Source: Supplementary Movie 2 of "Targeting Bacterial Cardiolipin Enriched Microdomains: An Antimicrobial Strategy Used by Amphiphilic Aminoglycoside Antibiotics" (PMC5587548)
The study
The authors treat the rod-shaped bacterium Pseudomonas aeruginosa with 3',6-dinonyl neamine (diNn), an amphiphilic aminoglycoside antibiotic, and test what it does to the membrane lipid cardiolipin, to membrane properties, to cell shape and to cell functions.

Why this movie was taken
It is one of a pair comparing live cells without and with diNn. The cells produce mCherry-MreB (red), a fluorescent version of MreB, an actin-like protein that lies under the cell membrane and helps set the rod shape. From the order in which the text cites the movies, this should be the diNn-treated one and Movie 1 the control; the file has no label to confirm it. Cells sat on an LB agarose pad, with diNn at 4 µg/mL for treated cells, for 10 min at 37 °C before imaging. The methods give one image every 30 s for 5 min, but this file has only 7 frames, some of them repeats, so the exact time of each is unknown. Single fluorescence panel on a grey border; no clock or scale bar.

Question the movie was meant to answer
Where is MreB in cells exposed to diNn, and does its position change over time?

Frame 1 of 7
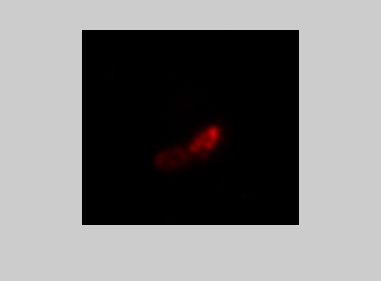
These Pseudomonas aeruginosa cells carry MreB, an actin-like protein that polymerises on the inner face of the inner membrane. In other rod-shaped bacteria, short MreB filaments travel around the cell's girth with the enzymes that insert new peptidoglycan, spreading growth along the side wall and keeping the rod's width. There, MreB is largely kept away from the poles, where curvature is high and anionic lipids such as cardiolipin concentrate; in E. coli those lipids help exclude it (PMC7719821). diNn is a cationic amphiphile that should act on such lipids, so the experiment asks whether disturbing the membrane also disturbs MreB's position and motion.

After at least 10 min of presumed diNn exposure, mCherry-MreB is unevenly distributed in both of two neighbouring cells. In the brighter one its strongest patch sits at or near the pole away from the neighbour, with weaker patches along the body. The other, apparently end to end with it and possibly its sister, is about a third as bright but also patterned: a patch near its own outer pole, an oblique band at the end facing the neighbour, and a weaker spot along the body. The two therefore differ in MreB amount, or in focus, more than in having a pattern.

The polar patches could be MreB displaced from the side wall, but fusion-protein aggregates could look the same. One frame shows neither whether diNn caused this pattern nor whether MreB is moving.

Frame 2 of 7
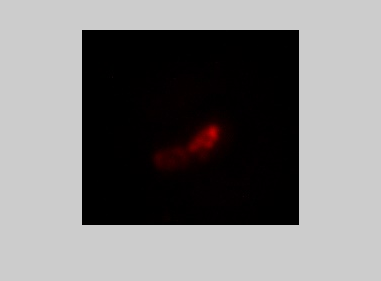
MreB holds its place in both cells over this interval. In the brighter cell the strongest mCherry-MreB patch stays at or near the outer pole, and the weaker patches on the flank and toward the neighbour keep their positions. The dimmer cell keeps its outer-pole patch and its oblique band. Outlines soften slightly in both cells together, which fits a small loss of focus better than MreB dispersing.

In E. coli growing in rich medium at 37 °C, MreB moves at about 20 nm per second (PMC7719821), so if about 30 s has passed and these filaments moved similarly, they could travel roughly 0.6 µm, a large part of a cell width. A patch that stays put could therefore be MreB uncoupled from wall synthesis or slowed by an altered membrane; E. coli lacking its main anionic lipids moves MreB at about half speed (PMC7719821). An inert aggregate would also stay put. Steady exchange of filaments within an unresolved patch would look the same, and the true interval is unknown, so a stall is only a possibility.

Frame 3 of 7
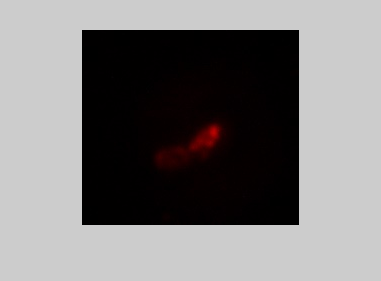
MreB again keeps its arrangement. In the brighter cell the strongest mCherry-MreB patch remains at or near the outer pole, and the flank patch and the one toward the neighbour stay where they were. The patches regain part of the sharpness they had lost, as expected if focus recovered, so I would not read this as MreB gathering at the pole. In the dimmer cell the outer-pole patch and the oblique band persist, while the weaker spot along the body blends into its surroundings. MreB at that spot could have dispersed or moved out of focus, but the spot was only slightly brighter than the rest of the cell.

What this adds is that patches on the body persist along with the polar ones, in both cells. A single inert aggregate at the pole would not by itself explain that, so a more general loss of MreB movement, perhaps because diNn disturbs the membrane it binds, remains possible. Several aggregates, or filaments turning over within unresolved patches, would fit as well. Neither cell visibly lengthens, but the interval is probably too short for growth to show.

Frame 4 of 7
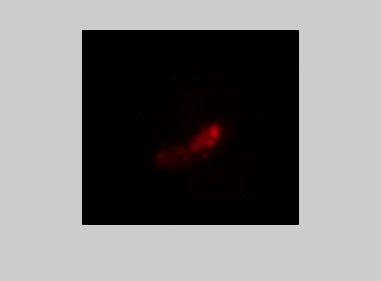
MreB may be shifting slightly within its patches, but its overall layout holds. In the brighter cell, the flank patch of mCherry-MreB stands out better from its surroundings, while the patch toward the neighbour has blended into a smoother signal along the body. Each changes by only about 4% relative to the cell's mean signal. The polar patch keeps its place, shape and share of the signal.

Bleaching alone would not make one patch more distinct, and a uniform loss of focus would not sharpen one while softening another. Local filament exchange or small movements could do both, so MreB here is perhaps not completely frozen, which slightly weakens the idea of a general stall. A small focus change could also do this if the patches lie at different depths, and the difference is no larger than the earlier flicker. No patch visibly travels across the cell. The dimmer cell still has its outer-pole patch and its oblique band, so whatever turnover exists has not dispersed MreB from the outer pole of either cell.

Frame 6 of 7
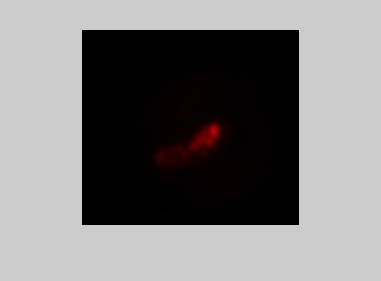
MreB keeps the same layout, and the small shifts inside its patches come and go without building up. In the brighter cell, the mCherry-MreB patch near the neighbour stands out slightly more again after blending into the body, while the flank patch has lost some of its separation. The polar patch, a little narrower, is still the strongest. Because the change seen at frame 4 has largely reversed, it now looks more like flicker or focus, and I would give less weight to the idea that it showed filament exchange.

In the dimmer cell MreB also remains concentrated at the outer pole, in a compact spot about 1.5 times the cell's mean signal, and in the oblique band at the end facing its neighbour. An oblique band is the shape a filament bundle lying partly around the girth could give. Its brightest stretch now sits about a tenth of a cell width further along than at first, too little to call movement when the neighbour's glow overlaps one end.

Persistent sites with no net travel fit MreB held in place, perhaps because diNn disturbs its membrane or wall-synthesis partners. Stable aggregates, or turnover within unresolved patches, fit equally well, and this movie alone cannot link them to diNn.

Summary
In other rod-shaped bacteria, MreB filaments lie on the inner membrane and move around the cell's girth with the enzymes that build the side wall, helping to keep the rod's width. These two Pseudomonas aeruginosa cells, presumably in diNn for at least 10 min, already have uneven mCherry-MreB at frame 1. The brighter cell concentrates it at or near the pole away from its neighbour, with weaker patches on one flank and toward the neighbour. The dimmer cell, about a third as bright, has a patch near its own outer pole and an oblique band at the end facing its neighbour. All these sites persist. The flank patch stands out slightly at frame 4 and this largely reverses by frame 6, so focus or flicker is as likely as filament exchange; a weak spot along the dimmer cell's body fades by frame 3. Neither cell divides, and the distance between the two outer-pole patches changes by less than about 1%, so growth is not detectable. There are six distinct images (frame 7 repeats frame 6), so exact times remain unknown. Static MreB could mean that diNn disturbs its membrane or wall-synthesis partners: E. coli lacking its main anionic lipids lets MreB into the poles and moves it at about half speed (PMC7719821). This movie does not test that.

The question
Partly answered. In both cells MreB is enriched at or near the outer pole, with further sites along the body, and no patch travels to a new site. After allowing for a small drift shared by both cells, the brighter cell's pattern is almost unchanged from first to last image; a flank patch moving by about a fifth of a cell width should have been detected. Movement within patches, or around the girth between images, could be missed. In Movie 1, the presumed untreated control, a similar pair rearranges more: MreB bands along the flanks change shape, and a small spot near the junction dims while another brightens in the neighbouring cell. This fits less MreB rearrangement with diNn, but only weakly, because each movie has two cells, treatment labels and times are missing, and the control varies in focus. One control cell also carries a strong MreB band reaching its outer pole, so polar enrichment alone cannot be blamed on diNn.

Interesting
The two cells differ about threefold in mCherry-MreB signal. If they are sisters, MreB may have been shared unequally, or one cell may have lost protein through a damaged envelope. Confidence is high for the difference, low for the cause, since focus could contribute. Z-stacks, lineage tracking and a viability dye would separate these.

MreB accumulates at the pole away from the neighbour in both cells. If the cells are sisters, these are the old poles, where protein aggregates collect in E. coli (PMC3636022). Confidence is moderate for the position, low for its meaning. Photobleaching recovery would test whether the patches exchange MreB, and cardiolipin co-staining, with an independently tagged MreB, whether they track lipid or the fusion.

A faint lobe of signal, about as bright as the dimmer cell, extends beyond the brighter cell's flank in all frames. It could be a local bulge where wall growth is misdirected, an adjoining out-of-focus cell, or blur. Confidence is low. Phase contrast with a membrane dye would show the outline, and a fluorescent D-amino acid would show whether wall is inserted there.

